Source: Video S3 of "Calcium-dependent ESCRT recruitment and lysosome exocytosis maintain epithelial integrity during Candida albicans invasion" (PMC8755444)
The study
The authors ask how human oral epithelial cells (TR146 line) cope with the fungus Candida albicans, whose hyphae push into the cells and secrete candidalysin, a pore-forming peptide toxin. They use live fungus or synthetic toxin and film the host cells.

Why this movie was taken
It follows the cell membrane over a long period in cells given synthetic toxin, with no fungus present. TR146 cells were imaged before and after adding 30 µM candidalysin, in the presence of FM4-64 (white), a lipophilic dye that labels the plasma membrane and does not cross intact bilayers. Single panel, greyscale; each frame is an extended-focus projection of a confocal z stack. One stack every 15 s for about 90 min at 37°C; the printed clock (h:min:s) runs from 00:00:00 to 01:29:30. The exact frame of toxin addition is not stated. The white box marks the region the authors show as a montage elsewhere. Scale bar 5 µm.

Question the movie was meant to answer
Do the shape and staining of the cell membrane change during candidalysin treatment, and what becomes of any altered membrane over time?

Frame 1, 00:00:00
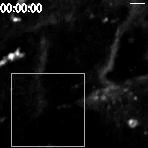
The TR146 cells form a small epithelial patch, each sealed by a plasma membrane that holds ion gradients and keeps calcium out of the cytosol. FM4-64 inserts into the outer leaflet and fluoresces there, so it reports membrane the medium can reach: the cell surface, plus anything pinched inward by endocytosis. Candidalysin will challenge this barrier by forming pores. In other cells, calcium entering through such pores triggers repair by lysosome exocytosis, endocytosis or ESCRT-driven shedding of damaged membrane; dye signal could therefore rise through added or folded membrane, or through dye entering leaky cells and staining internal membranes.

At this point the cells look intact. Their apposed membranes form thin, faint borders while their interiors stay nearly dark, as expected if the bilayer excludes the dye. One side of the field, reaching into the box, shows neither border nor texture and is darker than the cells; it is probably a cell-free gap, so the cells facing it have a free edge. Small puncta cluster near the junction where several borders meet, probably endosomes that have already taken up dye or small surface folds. A ring about 3 µm across and a few very bright clumps also predate any visible response; they may be vesicles, old blebs or debris, and should not be credited to the toxin. The boxed region holds only weak edge staining, a quiet baseline.

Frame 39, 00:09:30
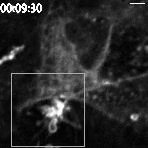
The membrane has begun a strong local response at the free edge of one cell, followed within about a minute by dye entry into that cell, as expected if candidalysin is now forming pores. The moment of addition is unknown; an abrupt brightening at 02:15 includes even the gap, so it could reflect added solution or an imaging change but not a local cell response. Along a thin process about 10 µm long that runs from the edge into the gap, the base brightens at 04:00. It is a compact FM4-64-rich clump by 05:15 and, by 08:00, a convoluted mass with a ring-like loop; growth then slows. The loop's dark lumen suggests a bleb or membrane tubule. Calcium-driven repair probably gathers damaged membrane here for shedding, but folding or simple blebbing would look similar, and release is not yet visible.

The cell behind this edge starts to gain signal between 04:30 and 05:00 and is filled with mottled staining by 09:30, around a rounded dark area that is probably its nucleus. Relative to a quiet neighbour, its cytoplasm is about three times brighter than before. Dye has probably crossed a leaky bilayer and reached internal membranes; surface membrane moving into the projection could contribute. Neighbouring cells stay darker, so damage is uneven. The older bright clump and ring persist, supporting their exclusion.

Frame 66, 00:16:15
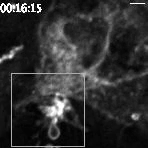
The altered membrane now remodels more than it accumulates. The dense mass at the cell's edge hardly grows, while its loop swells into a thin-walled teardrop, from roughly 3 to 4 µm across, mostly by 13:00 to 15:00. Its dark interior and sharp FM4-64-stained rim fit a fluid-filled bleb or vesicle, probably inflated by cell pressure or osmotic water entry and supplied with membrane from the clump. It projects into the dark gap, where nothing confines it, and remains attached through a bright neck, so shedding has still not occurred. A smaller loop at the edge of the clump facing the leaky cell also widens.

That cell's cytoplasmic staining rises gradually and becomes coarser, strongest beside the presumed nucleus, which stays comparatively dark. Dye is probably still reaching ER and other internal membranes; endocytosed dye could add to this. The neighbour across the border beside that nucleus gains faint signal. The gap around the clump stays dark, as expected for a probably cell-free area, so it says nothing about undamaged cells. Local membrane repair, if that is what the clump represents, has therefore not visibly reversed the staining.

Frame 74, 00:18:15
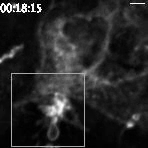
A second site of membrane accumulation now appears, so the local response is not unique to the boxed edge. Beside the older ring, where a thin curved process meets the free edge of another cell, a small FM4-64-rich wedge emerges by 17:00, rounds up by 17:30 and is a compact bright body about 2 µm across by 18:00. It grows in place over about a minute, much as the first clump did, which argues against drifting debris. Candidalysin damage may be drawing membrane together there, through folding, blebbing or calcium-driven repair; the old ring could also mark a spot already prone to this. The ring itself still predates the response.

The first clump is nearly steady. Its teardrop keeps its neck and dark lumen, so it has neither collapsed nor been shed. The leaky cell's staining shows no rise beyond frame-to-frame flicker, which probably means dye entry has slowed, though it does not show that the membrane has resealed.

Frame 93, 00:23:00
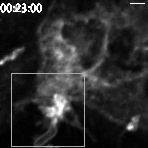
The bleb on the boxed clump is now lengthening into a tube instead of swelling or detaching. From about 18:45 it bends sideways, so that it runs obliquely through the gap instead of straight out from the leaky cell's edge, and it grows steadily from about 5 to 9 µm by 23:00 while narrowing slightly to about 3 µm wide. Its FM4-64-stained wall and dark lumen persist, so this is a hollow membrane sheath. Stretching one bleb would thin it markedly, so more membrane is probably flowing in through the bright neck, driven by fluid pressure or surface tethering. Its tip nears the edge of the field, but release is not visible.

The clump stays bright, and its small loop facing the leaky cell fills in, probably by collapse or folding. At the second site, the old ring loses its clear lumen against the compact body, perhaps through collapse or overlap.

The leaky cell's juxtanuclear patches brighten modestly, so its internal membranes are still loading, though more slowly than in the first minutes of dye entry; endocytosed dye concentrating there could also contribute.

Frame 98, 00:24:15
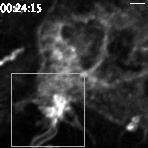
The membrane tube keeps extending from the boxed clump at about the same pace as before, roughly 0.6 µm per minute, reaching nearly 10 µm. Its far end moves sideways through the gap, roughly along the leaky cell's free edge, and now lies at the edge of the field, so a little of its tip may be hidden. The bright neck, stained wall and dark lumen all persist, which means the sheath is still attached and has not visibly been shed. The clump stays equally bright, so if it is feeding membrane into the tube, it is either being resupplied or losing too little to detect.

At the second site, the compact body and its neighbouring lobe become more distinct. A second faint curved outline now appears opposite the older curved process, so the two flank the dark area between them; this could be an early, thin-walled bleb or another cell's thin margin reaching into the gap.

The leaky cell's staining rises and falls with brightness flicker across the whole field, with no clear net gain. Dye uptake over these 75 seconds is therefore small, which neither shows nor rules out resealing.

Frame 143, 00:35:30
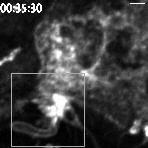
The boxed clump still holds its membrane tube rather than releasing it, and the tube keeps growing at a nearly constant rate, from about 10 µm at 24:15 to 14 µm by 32:00, before levelling off. Its width stays near 3 µm throughout, so new membrane is probably still being supplied as it lengthens. It also behaves as a flexible, closed sheath anchored at one end: between 32:00 and 32:30 it swings abruptly toward the leaky cell's side, bending near its bright neck and bringing its rounded tip fully into view. Fluid movement or slack in the membrane probably causes the swing. Its far end has begun to widen slightly by 35:30.

The clump becomes brighter and more solid, consistent with continued membrane packing or dye loading. Beside the second site, another intensely stained body appears at the field edge by 26:00 and enlarges by 30:00; it may be new accumulation or membrane moving into view.

The leaky cell's perinuclear patches brighten and coarsen, while its outer edge bulges about 1 µm, perhaps through swelling. Its right-hand neighbours also gain mottled staining, suggesting that dye entry or endocytosis is spreading despite any local repair.

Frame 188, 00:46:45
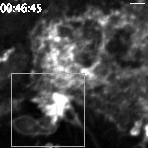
The attached membrane tube is remodelling into a balloon: its far end swells from about 3 to 6 µm wide, mostly by 43:00, while the stretch nearest the clump stays narrower. A waist now separates the two, but the bulb remains connected, so shedding is still not visible. With little change in overall length, the swelling implies fluid entry plus some added or unfolded membrane. Osmotic pressure, perhaps from toxin pores, or weakened support beneath the membrane could drive this. The rim looks fainter, which would fit membrane spreading.

The clump fills in between its lobes, probably through further packing, so the tube has not visibly depleted it.

The leaky cell's outer edge advances roughly 1.5–2 µm and loses sharpness, and the old bright strand beside it shifts the same way, as if pushed. This strengthens the case for swelling, though cell spreading is possible. Its perinuclear staining brightens and joins into coarser patches, consistent with continued dye loading. The second site is essentially unchanged.

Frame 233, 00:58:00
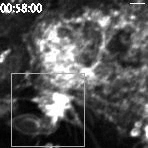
The leaky cell's internal membranes go on loading with FM4-64, now slowly. Its perinuclear patches merge, but much of the apparent brightening around 46:00 and 52:15 comes as steps across the whole field, including the gap, and is not a burst of dye entry. Compared at similar field brightness, its cytoplasm gains under 10% from about 46:00 to 58:00, although saturated signal may hide a further rise. The presumed nucleus stays darker, so the dye is following membranes, probably ER and endosomes reached through a leaky bilayer or by endocytosis. The neighbours on its right gain proportionally more, about 15-25%, from a lower level. Any repair at the clump has still not reversed this staining.

The cell's outer edge advances about another 1 µm, and the old strand shifts with it. The dense staining does not follow, leaving a weakly stained margin; swelling still fits, but a thin spreading or blebbing margin becomes more plausible.

The balloon keeps its size and its connection to the clump, so inflation has slowed and shedding is still not visible. A second curved contour becomes clear inside its rim, probably because the membrane has folded inward or the bulb overlaps its own stalk; the projection cannot distinguish these from an enclosed vesicle.

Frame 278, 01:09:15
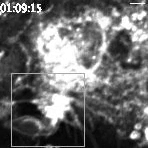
The right-hand neighbour now mounts its own abrupt membrane response, so strong remodelling is no longer confined to the first clump and second site. Intensely FM4-64-stained bodies appear at its far side by 01:05:45, then multiply beside its dark presumed nucleus into a cluster of rounded bodies about 1–2 µm across by 01:09:15. This speed resembles the earlier sites and suggests local membrane gathering or blebbing, perhaps triggered by calcium entry; swollen endosomes or dye-loaded internal vesicles would look similar in projection.

The leaky cell's perinuclear patches fuse into a nearly continuous saturated mass, so its internal membranes are still gaining dye or packing together. Small puncta appear over its presumed nucleus, and one over its neighbour's, from about 01:01:15, probably vesicles above or below them. A thin, stained contour emerges beyond its outer edge and the old strand moves further outward, supporting a spreading or blebbing margin.

The balloon remains attached and keeps its overall size, while its inner contour thickens into a bright arc on the side facing the clump and its far end tapers to a point, which could mean the tip has become tethered there. After more than an hour, its shedding is still not visible.

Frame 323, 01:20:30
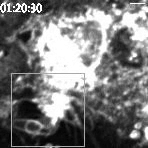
The attached balloon snaps into a new shape rather than shedding. Within a single 15-second interval, between 01:15:45 and 01:16:00, its outer sheath narrows from roughly 6 to 5 µm and tapers more sharply beyond the ring, while the inner contour becomes a complete ring about 4–5 µm high with a dark lumen, which then holds steady. Such a sudden change fits release of stored tension, as in a twist, a fold or a local rupture with fluid loss, better than slow deflation. A vesicle sealed inside it would look similar, so the ring is not proof of scission; the connection to the clump persists.

The leaky cell's saturated mass spreads and fills most remaining gaps, so its internal membranes are still loading. The presumed nucleus remains darker. At its outer edge, a dark pocket opens from about 01:12:15 and is bounded by stained strands by 01:16:45, perhaps a bleb or a gap between separating membranes.

In the right-hand neighbour, the rounded bodies fuse or overlap into larger masses, and further bright bodies appear beside the puncta over its dark nucleus by 01:17:15, so its response is still building.

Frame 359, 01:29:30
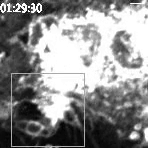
The right-hand neighbour now appears to lose its barrier to FM4-64 on a large scale, about 80 minutes after dye first entered the leaky cell. It had been gaining mottled staining gradually, so this is a final surge rather than first entry. Dye spreads from the bright masses at its far side around the presumed nucleus, slowly until about 01:25:00, then fast enough to saturate nearly all its cytoplasm by 01:29:30. The nucleus stays darker and sharply outlined, as expected if dye is filling ER and other perinuclear membranes through a ruptured or heavily permeabilised surface; endocytosis alone would probably be slower. The bodies I read as local membrane gathering may therefore have been early internal loading. The mottled region below stays dimmer beyond a sharp limit, probably a cell border, so failure is still cell by cell.

At the first leaky cell's outer margin, a second dark pocket opens behind a brightening strand, probably a bleb or separating membrane.

The boxed clump and its ringed sheath barely change and remain connected. Over this movie, altered membrane accumulates and remodels, but its shedding is never visible, and dye-loaded cells do not recover.

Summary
TR146 cells depend on an intact plasma membrane to hold ion gradients and exclude FM4-64, and at 00:00 their interiors are nearly dark. Candidalysin challenges that barrier by forming pores. From about 04:00 a thin process at one cell's free edge brightens and grows into a dense FM4-64-rich clump (05:15-08:00) that projects into what is probably a cell-free gap. The cell behind it begins to take up dye by 05:00 and is mottled by 09:30. The clump carries a bleb that inflates (to about 15:00), lengthens steadily into a hollow tube (about 5 to 14 µm, 18:15-32:00), swings abruptly (32:00-32:30), swells at its far end (by 43:00), then reorganises around an inner ring within 15 seconds (01:15:45-01:16:00). A second accumulation forms at 17:00-18:00. The first cell's internal membranes keep loading until they saturate; its right-hand neighbour stains gradually, gains bright bodies from 01:05:45 and fills in a final surge after 01:25:00. Their presumed nuclei stay darker, as expected for a membrane dye. Fluid pressure and membrane supply probably shape the tube. Calcium-driven repair could gather the clump: a companion movie shows a similar bright edge patch with a looped bleb in toxin-treated cells, and in other cell lines candidalysin is removed on shed vesicles (PMC12847973). This movie itself reports neither calcium nor repair proteins.

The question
The movie answers partly. Membrane shape and staining clearly change: compare 00:00:00 with 00:18:15 for the clump and bleb, 00:35:30 for the tube, 00:58:00 for the balloon and 01:29:30 for the inner ring and saturated cytoplasm. As for its fate, the altered membrane persists and remodels for about 85 minutes; it stays connected to the clump, and I see no release. Bright particles drift through the field in single frames, but none can be traced to the clump, and vesicles too small to resolve could be missed. Dye-loaded cells do not clear their staining. Unresolved are whether the clump is repair or damage, whether the inner ring is a separate vesicle, and when toxin was added. Without an untreated control here, causation by toxin, and the part played by ordinary endocytosis, cannot be judged.

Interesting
1. The tube lengthens for about 13 minutes at a steady 0.6 µm per minute and a nearly constant width of about 3 µm, and only later balloons at its far end. Steady membrane supply through the neck could set the pace, and cortical actin might set the width, then weaken. Confidence is high for the sequence, low for the cause. Test: image LifeAct with FM4-64, and add osmotic protectants or actin inhibitors.

2. Dye starts to enter one cell at about 05:00, but its neighbour's final surge comes about 80 minutes later, after gradual staining and a build-up of bright bodies. Cells may differ in toxin binding or repair capacity, or the first cell's failure may stress its neighbour. Confidence is high for the timing difference, low for its cause. Test: combine calcium and impermeant DNA-dye imaging with labelled toxin across many cells, with and without calcium or ESCRT.

3. A complete ring appears inside the sheath within one 15-second frame interval. It could be a sealed vesicle, an infolding or a twist of the sheath; the suddenness favours release of stored tension over slow deflation. Confidence is high for the speed, low for the structure, because the projection merges depths. Test: examine the original z slices, bleach the ring to test continuity, or use correlative electron microscopy.

